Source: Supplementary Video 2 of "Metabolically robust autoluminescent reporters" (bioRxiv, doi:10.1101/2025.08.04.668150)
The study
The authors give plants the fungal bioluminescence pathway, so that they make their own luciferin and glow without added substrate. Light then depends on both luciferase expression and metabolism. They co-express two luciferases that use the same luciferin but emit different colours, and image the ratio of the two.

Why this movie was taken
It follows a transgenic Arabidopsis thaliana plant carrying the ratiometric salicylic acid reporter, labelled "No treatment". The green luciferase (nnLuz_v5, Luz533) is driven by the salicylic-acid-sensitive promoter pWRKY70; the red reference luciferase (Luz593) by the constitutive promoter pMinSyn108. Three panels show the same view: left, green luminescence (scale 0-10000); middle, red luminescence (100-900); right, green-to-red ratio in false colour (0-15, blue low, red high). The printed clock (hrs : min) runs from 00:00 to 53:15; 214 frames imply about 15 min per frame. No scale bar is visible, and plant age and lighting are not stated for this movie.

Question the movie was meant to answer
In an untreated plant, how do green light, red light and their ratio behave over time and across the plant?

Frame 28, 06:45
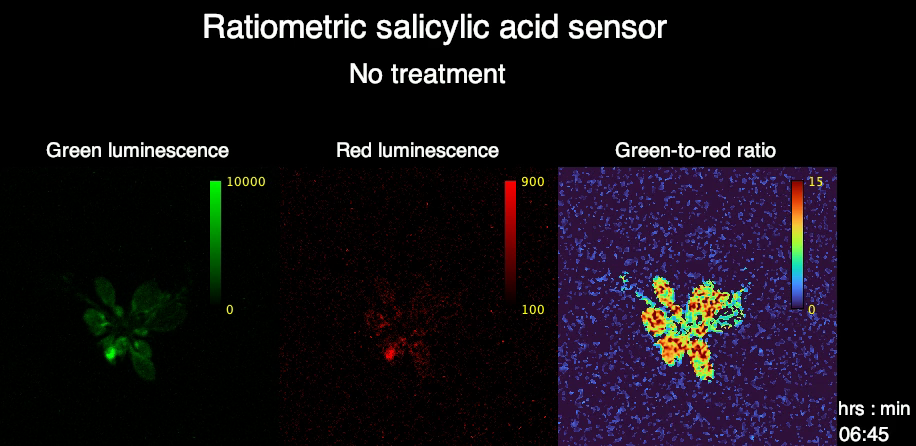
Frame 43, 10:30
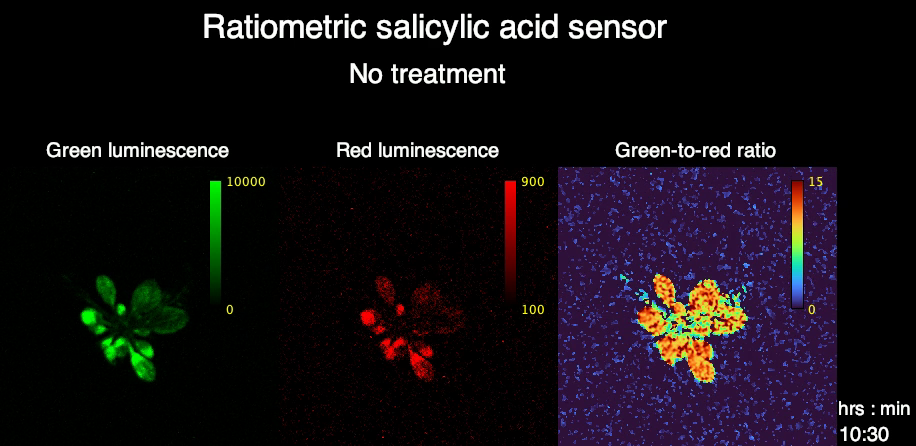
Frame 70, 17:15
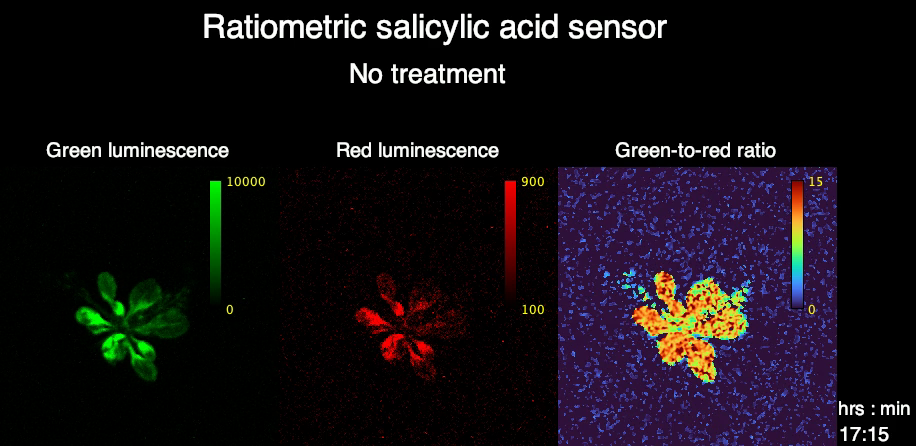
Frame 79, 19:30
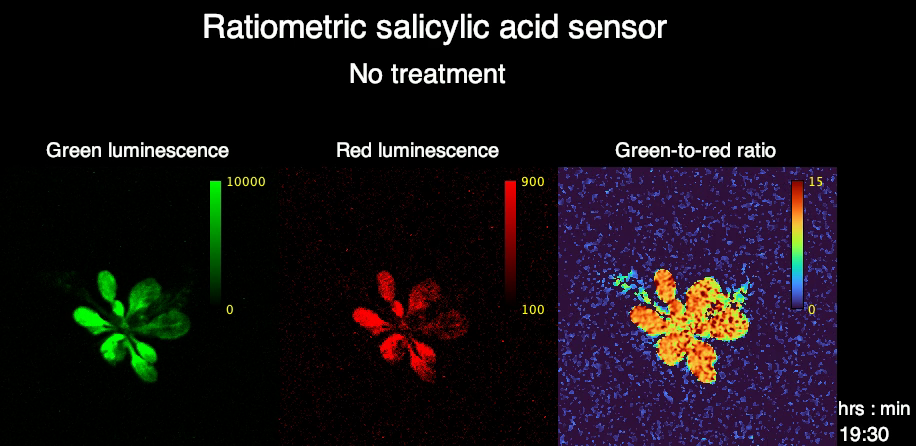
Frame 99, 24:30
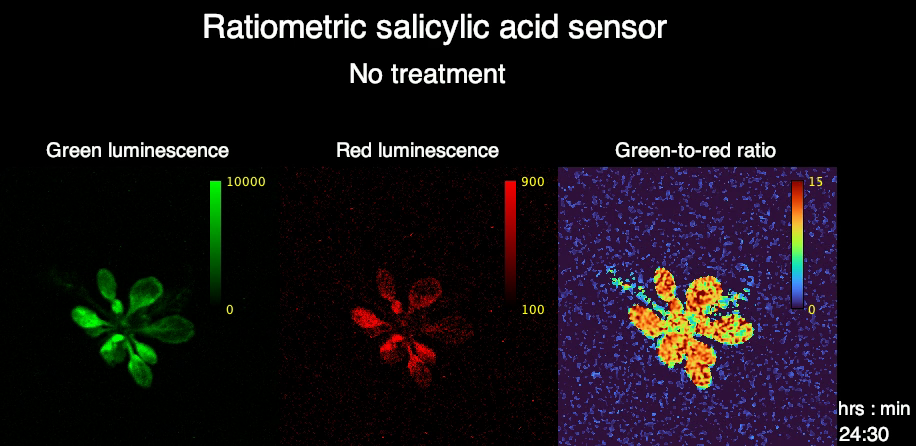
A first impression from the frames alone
Blades and leaf bases change in opposite directions at the same moment. Seen: at 16:00-16:30 most blades lose about a third to a half of their light in both luciferases, while the centre and lower inner leaves gain about a fifth; by 17:15 petioles and basal tissue are bright. Ratio is preserved. A change in camera gain cannot brighten one tissue and dim another. Inference: the usable luciferin pool in blades turns over within tens of minutes, because two luciferase proteins are unlikely to be lost equally that fast. One cue may cut cofactor or precursor supply in photosynthetic source tissue while raising it in sink tissue. Redistribution of luciferin or a precursor is also possible but not shown.

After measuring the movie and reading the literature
Most leaf blades dim while some bases brighten
In one self-glowing Arabidopsis plant, five of six measured outer blade areas lost about a third to a half of their light within 45 minutes while some leaf stalks and bases brightened, once, at what was probably lights-on; the cause was not tested.

Two limits come first. The pattern is seen in one plant at one transition, and nothing here tests its cause. At the only comparable later step, frame 161, the same blades brighten instead.

The observation itself is real. Between 16:00 and 16:45, five of six distal blade ROIs lose 30-54% of green and 38-62% of red light, while four of nine basal or central ROIs gain 10-26% in both colours. The division is not clean: the left blade rises, the upper-left and upper-right bases fall, two basal ROIs are flat and the centre first rises only in green. The step is still the most two-signed of 212 comparisons, far above ROI scatter of 0.6-3.3%. In two leaves where the test works, projected area does not shrink, so tilt is an unlikely main cause there. A camera setting cannot dim one tissue and brighten another. The decoded ratio dips only about 5%.

After the drop, light returns base-first by rank in five of six leaf axes, in both colours, but clear travel is limited to two, the upper-right and lower inner leaves. After the earlier dark-like step the order in those two leaves is reversed. Total light first falls 12%, then rises well above its start, so a fixed pool moved from blade to base is not enough.

The cue is probably lights-on. Background outside the plant switches level near frames 32, 66, 127 and 161, like edges being 23.75 h apart. Methods give no photoperiod, and camera warmth is an alternative, so this is inference. Against it, the frame-32 edge has no sharp luminescence step and the frame-125 spike precedes the background drop.

The interpretation is partly supported. A shared influence on both luciferases is well supported, since both colours change together despite different promoters. Turnover of the luciferin pool within tens of minutes is untested; pH, oxygen or light damage acting equally on both enzymes would look the same.

The paper plots the whole-plant trough at about 16.5 h and a small ratio dip in five plants, but not the spatial split. Light- and sugar-dependent precursor supply is known in tobacco. What remains is a within-plant detail, seen once; movie 1 gives only an unmeasured hint at two of three steps. Controlled lamp steps with luciferin feeding would decide.

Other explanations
These overlap and do not sum to one.

1. Direct, equal effect on both luciferases or on luciferin in blades (pH, oxygen, light damage), about 35%. Fits speed and both colours. Cannot be separated from supply here. Lamp heat alone should not brighten bases.

2. Export of luciferin or precursor from blades to bases, about 15%. For: opposite signs. Against: displayed total falls 12% first, then rises from 28 to at least 50 (frames 68-82), so a fixed pool is not enough; 2 of 9 basal ROIs fall.

3. Chloroplast movement or changed reabsorption, about 10%. Could dim blades. Against: up to 54% loss, and gains elsewhere. Untested.

4. Leaf tilt or movement as main cause, about 10%. Some leaves shift at frame 66. Area is unchanged in 2 leaves; the test failed to inform in 2 others.

5. Camera gain, splice, saturation, under 3%. Against: opposite signs in one frame, both channels, falling ROIs unsaturated.

6. SA reporter expression, under 3%. Against: the constitutive red channel changes as much.

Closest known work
Nearest, opened: PMC10363767, fungal-pathway tobacco. Same: luminescence follows a 12 h/12 h light cycle; DCMU, lack of sucrose or long darkness lower light, caffeic acid and hispidin. Differs, and left as new: opposite responses of blades and some bases within 45 minutes, and base-first recovery, in one Arabidopsis plant. It found light raises output; here most blades fall at the inferred lights-on.

PMC7164954 (opened, passages): petunia petal time courses with a 35S control; no spatial split in passages returned.
PMC10927554 (opened, passages): brighter pathway; none in passages returned.
PMC13376918 (opened, passages): same group's SA/JA reporters; search words returned nothing on this pattern; its figures were not seen.
PMC5988422 (abstract only): spatial waves of clock gene expression, a different signal.

Not reachable: preprint 10.1101/2025.02.17.636591, and the 2020 autoluminescent tobacco paper, remembered as describing diurnal and spatial patterns; untested. Novelty is therefore provisional.

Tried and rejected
- 'Blades versus bases' as a rule: narrowed. The left blade rises and 2 of 9 basal ROIs fall.
- Fixed response to every dawn: rejected, 1 of 2 steps.
- Base-first recovery as a general wave: narrowed to 5 of 6 leaves by rank, clear travel in 2. Points along an axis are smoothed and not independent. After the dark-like step, upper-right and lower inner leaves rise tip first (rho -0.68 to -0.79), the outer lower base first.
- Tilt: not supported in 2 leaves, untested in the others.
- Gain, splice, saturation: rejected.
- Moving a fixed pool: not supported by totals.
- G/R taken directly from the panels: misleading in dim tissue because red display clips below 100; ratio panel used instead.
- Movies 3-4: tissues mostly rise and fall together; infiltrated, few frames. Movie 1 down-pixels include movement edges, and the Luz593 rosette is too dim to serve as control.

